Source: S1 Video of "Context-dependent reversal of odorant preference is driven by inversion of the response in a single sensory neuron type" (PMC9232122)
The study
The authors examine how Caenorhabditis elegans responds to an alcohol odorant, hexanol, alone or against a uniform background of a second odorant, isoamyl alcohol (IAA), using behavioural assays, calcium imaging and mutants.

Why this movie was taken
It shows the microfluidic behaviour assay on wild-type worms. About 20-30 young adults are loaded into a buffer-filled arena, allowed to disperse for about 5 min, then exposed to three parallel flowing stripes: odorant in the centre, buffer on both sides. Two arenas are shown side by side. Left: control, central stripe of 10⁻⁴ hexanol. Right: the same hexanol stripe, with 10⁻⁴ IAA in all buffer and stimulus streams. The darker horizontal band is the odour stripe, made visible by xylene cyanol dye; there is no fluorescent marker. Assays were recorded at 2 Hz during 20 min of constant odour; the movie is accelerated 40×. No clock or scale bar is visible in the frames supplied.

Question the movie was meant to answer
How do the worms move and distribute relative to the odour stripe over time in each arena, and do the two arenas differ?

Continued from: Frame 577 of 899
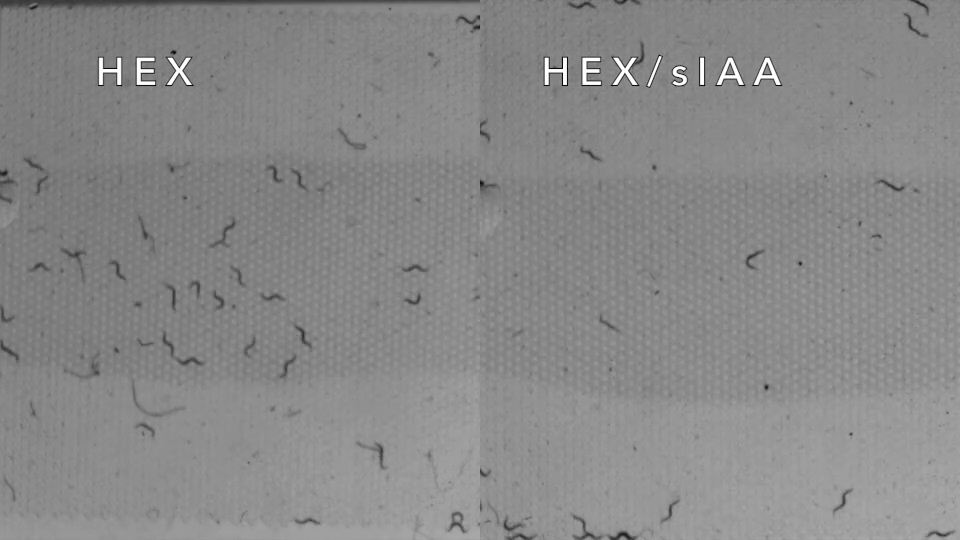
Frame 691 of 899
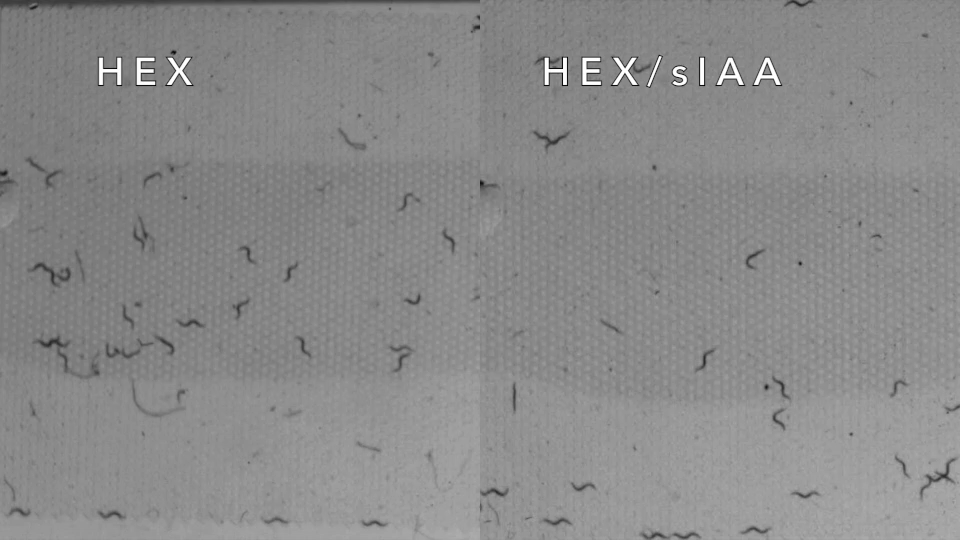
Worms in uniform IAA now cross hexanol without settling, so the odour shortens their stay rather than sealing them out. Over about 152 s, the worm that was just inside the border nearest the lettering traverses the stripe and leaves through the opposite border within about 65 s. Later two more enter from the lettering side and run to that opposite border in under a minute; one is now just inside it, while the other has touched the edge and turned back inward. A neighbour just outside came from the buffer. Most of the population has gathered in the buffer beyond. My frame 577 wording, "cutting entries short", was too narrow. Aversion probably acts as a modest bias on each encounter: turning or exit is favoured, but a forward run can override it. The lone curled worm still has not moved.

Hexanol alone keeps roughly twenty worms inside. Its knots form and dissolve, then worms line the inner edge of one border and a few reach the sparse far end. The worm I described as bending outside probably re-entered soon after, while another now lies just outside, consistent with odour-loss turning that recaptures most, not all.

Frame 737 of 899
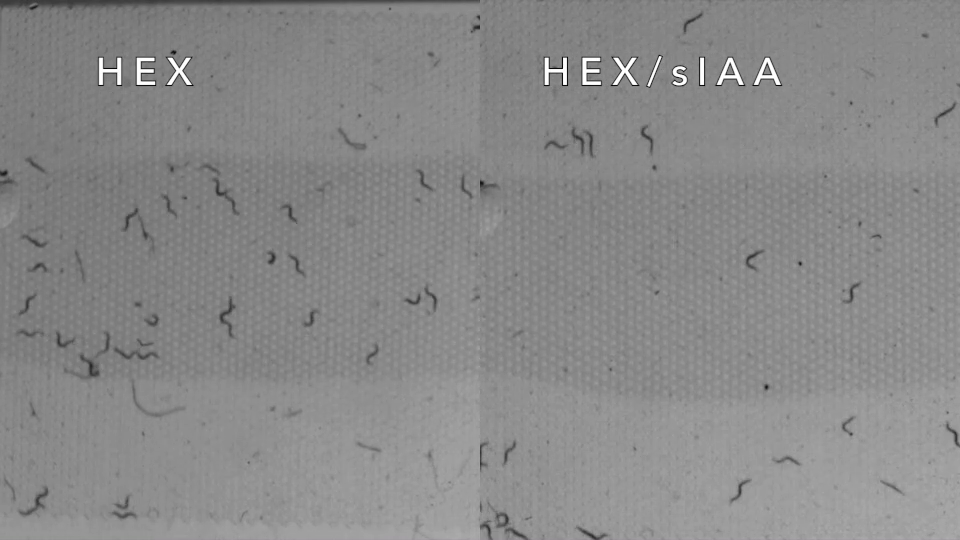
Worms in uniform IAA can run straight through hexanol without being held by it. Over about 61 s, the worm that had turned back at the border opposite the lettering crosses nearly the full stripe in about half a minute, exits on the lettering side and stays among worms in the buffer there, so falling hexanol triggers no prompt return. Another, just inside that opposite border, hooks there and turns back into the odour, then wanders slowly inside, so leaving is not automatic either. Hexanol thus acts as a leaky deterrent. The straight worm that had lain rigid for minutes slides out into buffer without changing shape, so it is probably carried passively and should not count as an exit by choice. Brief transits contribute to the low occupancy, probably because IAA has weakened odour-loss retention and left an aversive bias.

Hexanol alone keeps its crowd through repeated corrections. One worm emerges just outside a border, bends, and is gone from the buffer about 20 s later, probably back among its neighbours. Another appears to enter from buffer near the sparse end, while worms reaching the border nearest the lettering stay along or inside it. A worm also closes into a ring deep inside, so crowding or spontaneous turning still contributes alongside odour loss.

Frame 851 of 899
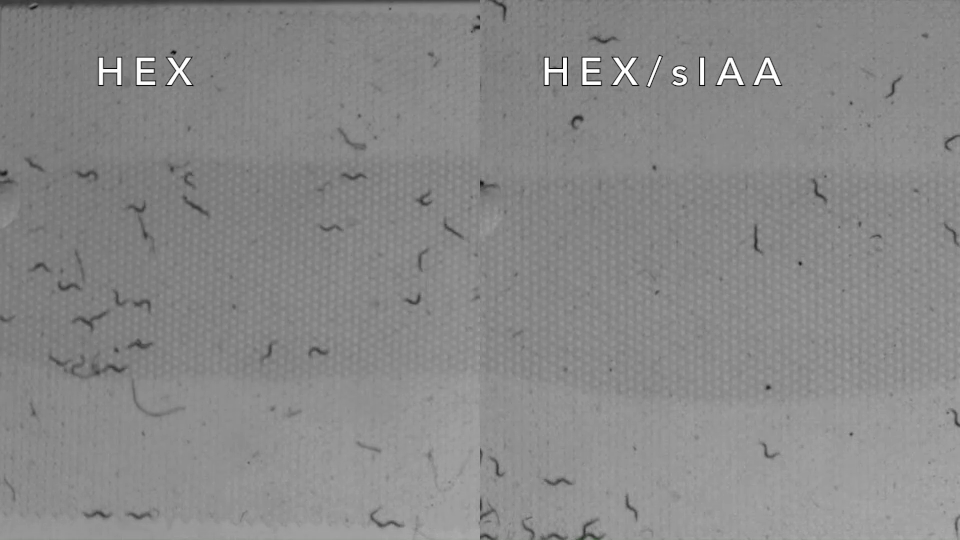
Uniform IAA lets worms enter hexanol but gives them little reason to stay. Over about 152 s, the worm that had left on the lettering side re-enters about 50 s after leaving and crosses to the opposite border in about 30 s. It dips outside, comes briefly back in, then leaves. The slower visitor crawls along the stripe and out of view after about 75 s, still within the odour, so its disappearance is not evidence of avoidance. Later visitors arrive from that unseen part of the stripe, so three worms are inside again with the lone worm, one just within the border nearest the lettering. Repeated crossing without settling, with most worms in buffer and many along the far wall, fits weak odour-loss recapture plus aversion. Walls still inflate the bias. A correction: the lone worm is alive, since it straightens and re-bends, but it does not travel and still should not count as a choice.

Hexanol alone keeps roughly twenty worms circulating inside. One straddles the border opposite the lettering beside a C-shaped neighbour, and neither is then seen in nearby buffer, consistent with recapture probably driven by AWC-type neurons. A head-to-tail chain forms near the loading end and disperses within the odour, so contact clusters worms only transiently. About five crawling worms now occupy the once-empty far third, weakening loading as the explanation.

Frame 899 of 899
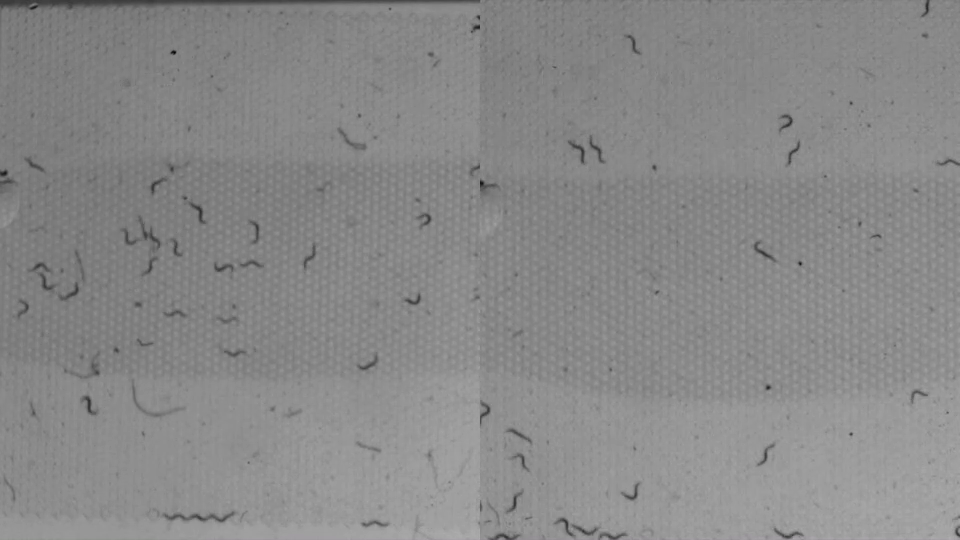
Uniform IAA leaves hexanol a place worms approach but do not occupy. Over about 64 s, the visitor just inside the border nearest the lettering is gone from the stripe within about 10 s, while worms appear in the buffer beyond. After that only the non-travelling lone worm remains. Several worms then gather just outside that border, one curled, and another bends at the opposite edge; no entry is visible before the movie ends. With the far-wall crowd partly dispersed, one of about twenty-two worms in a stripe covering two-fifths of the field supports aversion. In other work hexanol activates AWC in uniform IAA and animals avoid it (PMC12324235), so the same neuron that normally holds worms in odour may now turn them away; the movie itself cannot identify it.

Hexanol alone still holds about twenty worms, which bend, meet and separate inside. One exits opposite the lettering, closes into a ring, then straightens just outside; its turn fits odour-loss signalling, but its return is unseen. About a third of the crawling worms inside now lie in the half of the stripe away from the loading end, where none began, so loading no longer explains the crowd on its own.

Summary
*C. elegans* steers by converting changes in odour over time into runs and turns. From other work, head sensory neurons such as AWC pass this information to interneurons that control reversals and steering.

At the start, most worms in both arenas lie in the hexanol stripe, toward the loading end. With hexanol alone, about twenty to twenty-five worms, close to 80% of those crawling in view, remain inside throughout the 20 min. They bend, meet and separate, and slowly spread along the stripe. Some that reach or cross a border curl and return, as around 2.5 min (frames 109–115) and 6.8–7.4 min (frames 309–331), although a few escape.

Under uniform IAA, worms leave through both borders by about 3 min (frame 131), without prompt returns. Of about fifteen inside initially, roughly four remain near 7 min and one or two by 10 min (frame 463). Worms later cross or visit the stripe but do not accumulate. At 20 min (frame 899), only a non-travelling worm is inside.

Uniform IAA thus largely removes odour-loss recapture and makes hexanol mildly repellent at each encounter, enough to empty the stripe. The likely cause is AWC: from other work, hexanol inhibits AWC when alone but activates it in uniform IAA (PMC12324235), and the study's companion calcium recording shows both responses, in one animal each.

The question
The worms' distributions clearly differ. Hexanol alone retains most worms, whereas the same hexanol in uniform IAA becomes a stripe they leave and rarely occupy. It covers about 40% of the field, but holds about 10% or less of the worms at 10 min and one of about twenty-two at the end. Frames 1, 131, 309, 577 and 899 show the divergence.

The movie answers how behaviour changes only partly. Curling and return after exit (frames 109–115 and 309–331) support attraction. Aborted entry (frame 331), brief visits (frames 463–577) and near-empty occupancy support aversion. However, some IAA worms run straight through or turn back inside at a border (frames 681–711), wall-following inflates the bias, some visitors leave or arrive at the edge of view, and loading contributes to the early crowd in hexanol alone. Only one arena per condition is shown, without an IAA arena lacking hexanol, and this movie alone cannot identify the responsible neurons.

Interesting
1. An escaped worm turned back only after travelling into buffer (frames 309–331), and another closed into a ring about a body length outside before returning (frames 109–115). The odour-loss signal may outlast the crossing and trigger a delayed turn. Confidence is moderate, since turns also occur deep inside. Track exit-to-turn delay while imaging AWC, and compare AWC-silenced worms.

2. Worms under IAA made long runs inside and outside hexanol (frames 295–309), and one crossed the stripe both ways within about 80 s (frames 691–771), while hexanol-only worms often turned locally. IAA may shift the general search state as well as odour sign. Confidence is low, because crowding differs. Measure speed and turn rate at matched density, with uniform IAA alone.

3. Three worms under IAA stopped travelling in the stripe, with different fates. One lay coiled near the loading end for minutes, then opened and crawled out (about frame 343). One has bent near the same central site from about 7 min to the end. One straight worm slid, parked, then slid out (frames 163–207 and 695–737) without changing shape, probably carried passively. These could reflect quiescence, entrapment and injury or death respectively; confidence is low. High-magnification imaging of pharyngeal pumping, plus a mechanical stimulus, would distinguish a quiescent worm from a trapped or damaged one.

